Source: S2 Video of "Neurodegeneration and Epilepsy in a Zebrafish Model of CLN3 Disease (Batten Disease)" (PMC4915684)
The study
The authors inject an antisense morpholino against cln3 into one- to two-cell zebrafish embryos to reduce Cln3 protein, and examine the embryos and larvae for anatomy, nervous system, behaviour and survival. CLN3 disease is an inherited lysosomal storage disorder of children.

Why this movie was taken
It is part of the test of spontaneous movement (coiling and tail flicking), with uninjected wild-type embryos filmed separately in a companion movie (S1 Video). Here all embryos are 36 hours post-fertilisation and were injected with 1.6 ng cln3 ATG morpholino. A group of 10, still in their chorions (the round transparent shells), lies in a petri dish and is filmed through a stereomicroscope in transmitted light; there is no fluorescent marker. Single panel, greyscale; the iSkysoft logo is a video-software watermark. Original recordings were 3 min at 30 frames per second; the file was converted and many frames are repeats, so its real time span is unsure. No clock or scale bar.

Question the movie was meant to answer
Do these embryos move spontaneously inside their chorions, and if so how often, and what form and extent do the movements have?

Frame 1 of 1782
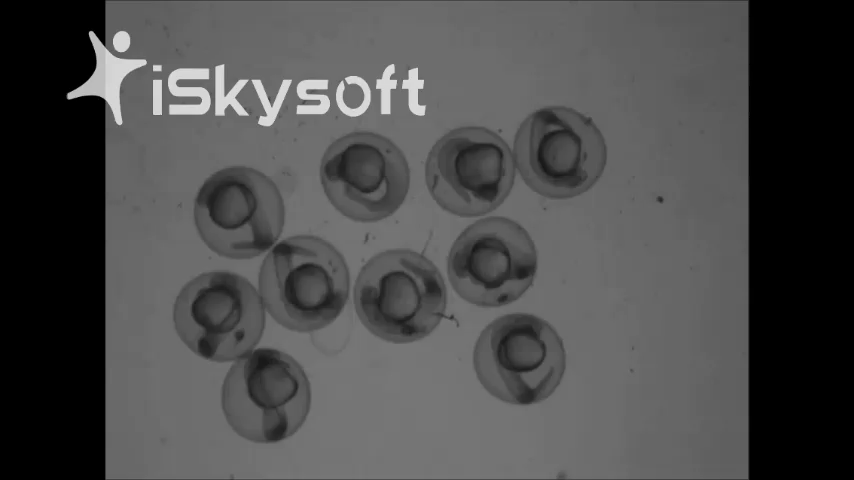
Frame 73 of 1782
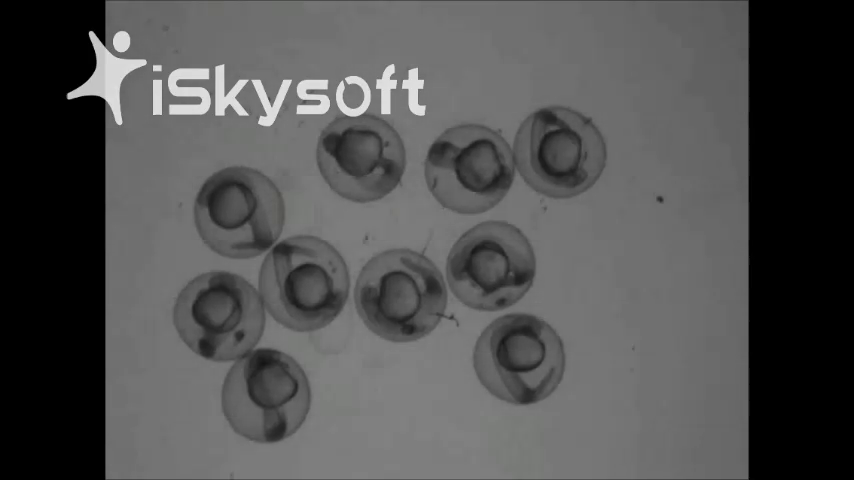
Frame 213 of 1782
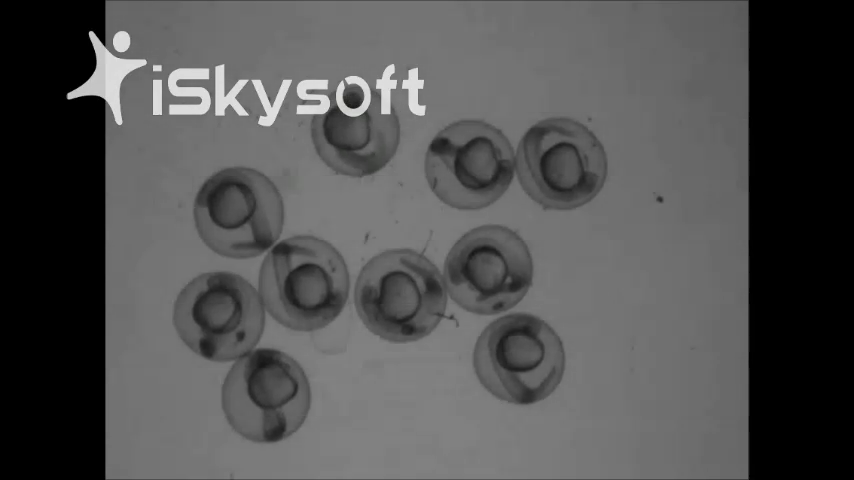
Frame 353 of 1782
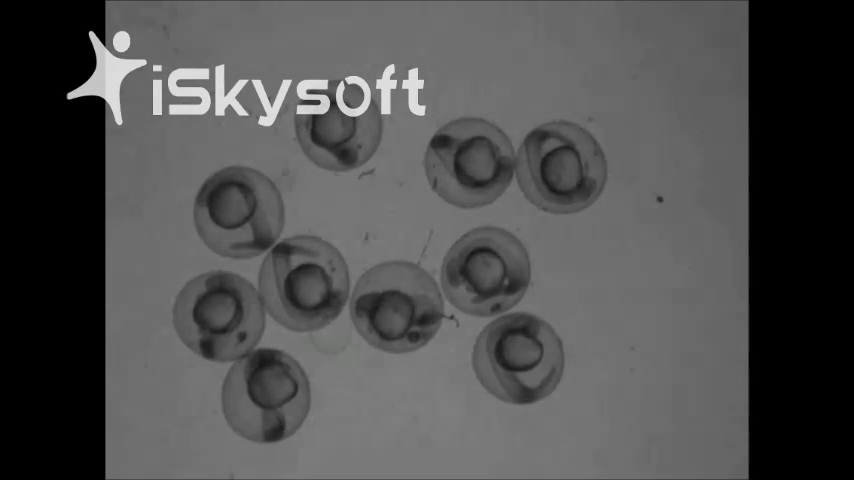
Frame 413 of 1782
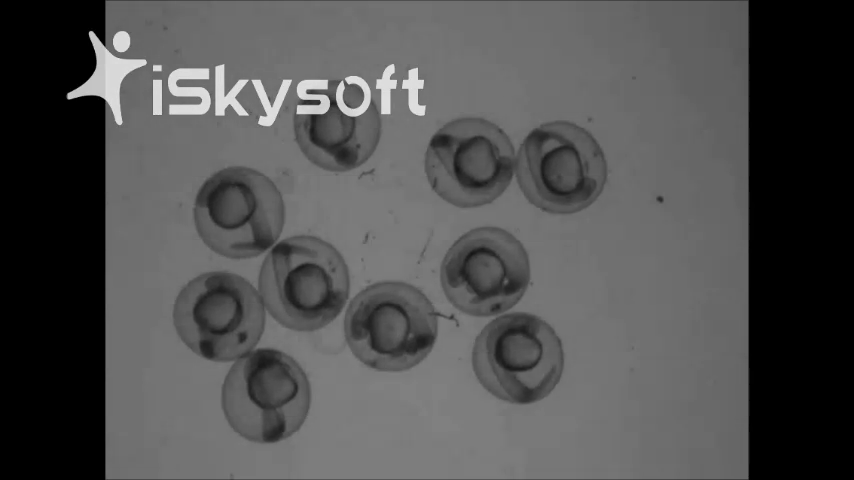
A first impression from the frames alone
Cln3-targeted embryos move more often than the uninjected wild types, not less. Seen: eight of ten morphants clearly move, and my notes count about 32 bouts, many of them turning the whole body. The notes give five bouts in three of ten embryos for a wild-type film of nearly equal length; that film is not on these sheets. A lysosomal disease model might be expected to show weak or sparse movement. Inference: the circuit could be more excitable, the embryos could be developmentally younger (coiling is more frequent earlier), or injection, light or handling could have differed. One dish per group cannot choose between these.

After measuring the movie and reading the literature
Cln3-knockdown fish embryos twitch more than uninjected ones
In one dish filmed at 36 hours, 8 of 10 zebrafish embryos injected to block cln3 moved inside their shells (about 33 bouts) against 3 of 10 uninjected embryos (5 bouts), a difference the authors already counted, plotted and discussed.

What cannot be tested comes first: with one dish per group, no control-injected or rescued embryos, no staging and no clock, these films cannot say why the groups differ.

Zebrafish embryos coil spontaneously in the chorion, and how often depends strongly on age. The first reader noticed that embryos injected with a cln3 morpholino move more at 36 hours than the uninjected group in the companion film. That is what the pixels show. With identical settings in both films, morphants gave 33 bouts in 8 of 10 embryos, and wild types six threshold crossings in 4 of 10. One wild-type crossing is a chorion shoved by its coiling neighbour, leaving five bouts in 3 of 10. Twelve detector settings gave 22-38 against 6-8. Still wild types stay near noise with a more sensitive detector.

Some measurements weaken the contrast. Two morphants never move. Counting only moving embryos gives p = 0.07. Bout length does not differ reliably, and an attempt to use the heartbeat as a clock failed, so absolute rates and the time base remain unverified. Equal file lengths and similar encoding make a several-fold mismatch unlikely.

The source paper already reports the finding. It describes considerably more tail flicks at 36 hours, and Fig 5D plots about 17 against about 1 per three minutes, with no significant difference at 24 or 48 hours. These may be the same embryos. The Discussion proposes seizure-like activity or developmental delay. I lean to delay: wild-type movement falls between 24 and 48 hours, morphants also end quiet, and their heads are underdeveloped at 32 hours. But morphants at 36 hours exceed even the wild-type 24-hour mean, so a plain shift is not enough. Hyperexcitability has some support from the EEG figure, though the authors could not record at 36 hours. Non-specific injection effects remain open: the control was uninjected, and a later study found no obvious morphological defect after cln3 loss.

One sentence of the paper does not fit its film. It says morphants could only flick the tail weakly. Leaving out the embryo under the watermark, 18 of 27 morphant bouts, with at least one in each of seven embryos, end in a changed pose, as do 5 of 5 wild-type bouts; 388 quiet intervals gave no false change. Embryo 9 visibly turns over. Morphant motion is still weaker on average (per-embryo p = 0.012, 8 against 3 embryos).

Verdict: observation confirmed, already in the source paper, cause untested, low interest.

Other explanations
(1) Seizure-like or myoclonic hyperexcitability (about 25%). For: EEG spiking in morphants, 2-4 Hz power raised and kept with p53 MO (Fig 4; n = 5, 6, 6); kcnj10a morphants show spontaneous contractions at 30 hpf. Against: the authors could not record EEG at 36 hpf; the excess is gone by 48 hpf; the bout viewed looks like coiling. (2) Non-specific injection or morpholino effect, or handling, apart from delay (about 25%). For: the comparison is with uninjected embryos; a later study found no obvious morphological defect with three cln3 MOs or in two mutant lines. Against: mismatch and p53 MOs gave no morphological phenotype, but no coiling count for them was found in the passages read. (3) Different time base or light (about 5%). Files have nearly equal length, both have a whole-field step near frame 800, and mean grey is 80.4 and 80.7. A heartbeat clock was tried and failed: no clean spectral peak. Bout lengths do not differ reliably, so they cannot settle it. A mismatch would have to be several-fold to explain 33 against 6. (4) Passive shoving, drift or compression: explains WT E9 only; quiet-interval controls give no false pose changes.

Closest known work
Nearest: PMC4915684 (opened, source paper): same result, same films, larger count. Nothing is left as new for the frequency finding; only the 'only weakly flick' wording is challenged. PMC10776888 (opened by passages): cln3 morphants and mutants without obvious morphological defects; abstract reports larval hyposensitivity to light change and hypersensitivity to pro-convulsive drugs; passages found show no 36 hpf coiling count; it contrasts its results with the source paper. PMC3828195 (opened by passages): kcnj10a morphants show spontaneous contractions at 30 hpf, normalised by wild-type cRNA; different gene, with rescue. PMC10293418 (opened by passages): normal coiling course, early peak and a second control burst peak at 38 hpf. PMC8391278 (seen in search only): a pixel-intensity method for tail coiling.

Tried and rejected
Automatic ring tracking of chorions locked onto yolks and lost one embryo; replaced by keyframed centres read from the contact sheets. Frame rate could not be read, as only PNGs are present. A heartbeat clock from still embryos gave no usable peak. Earlier claim that wild-type bouts are shorter, and the time-base argument built on it, is withdrawn: not significant. Anatomical staging was not possible at this resolution. That each file is a 60 s third of a 3 min recording is only a guess from frame counts.

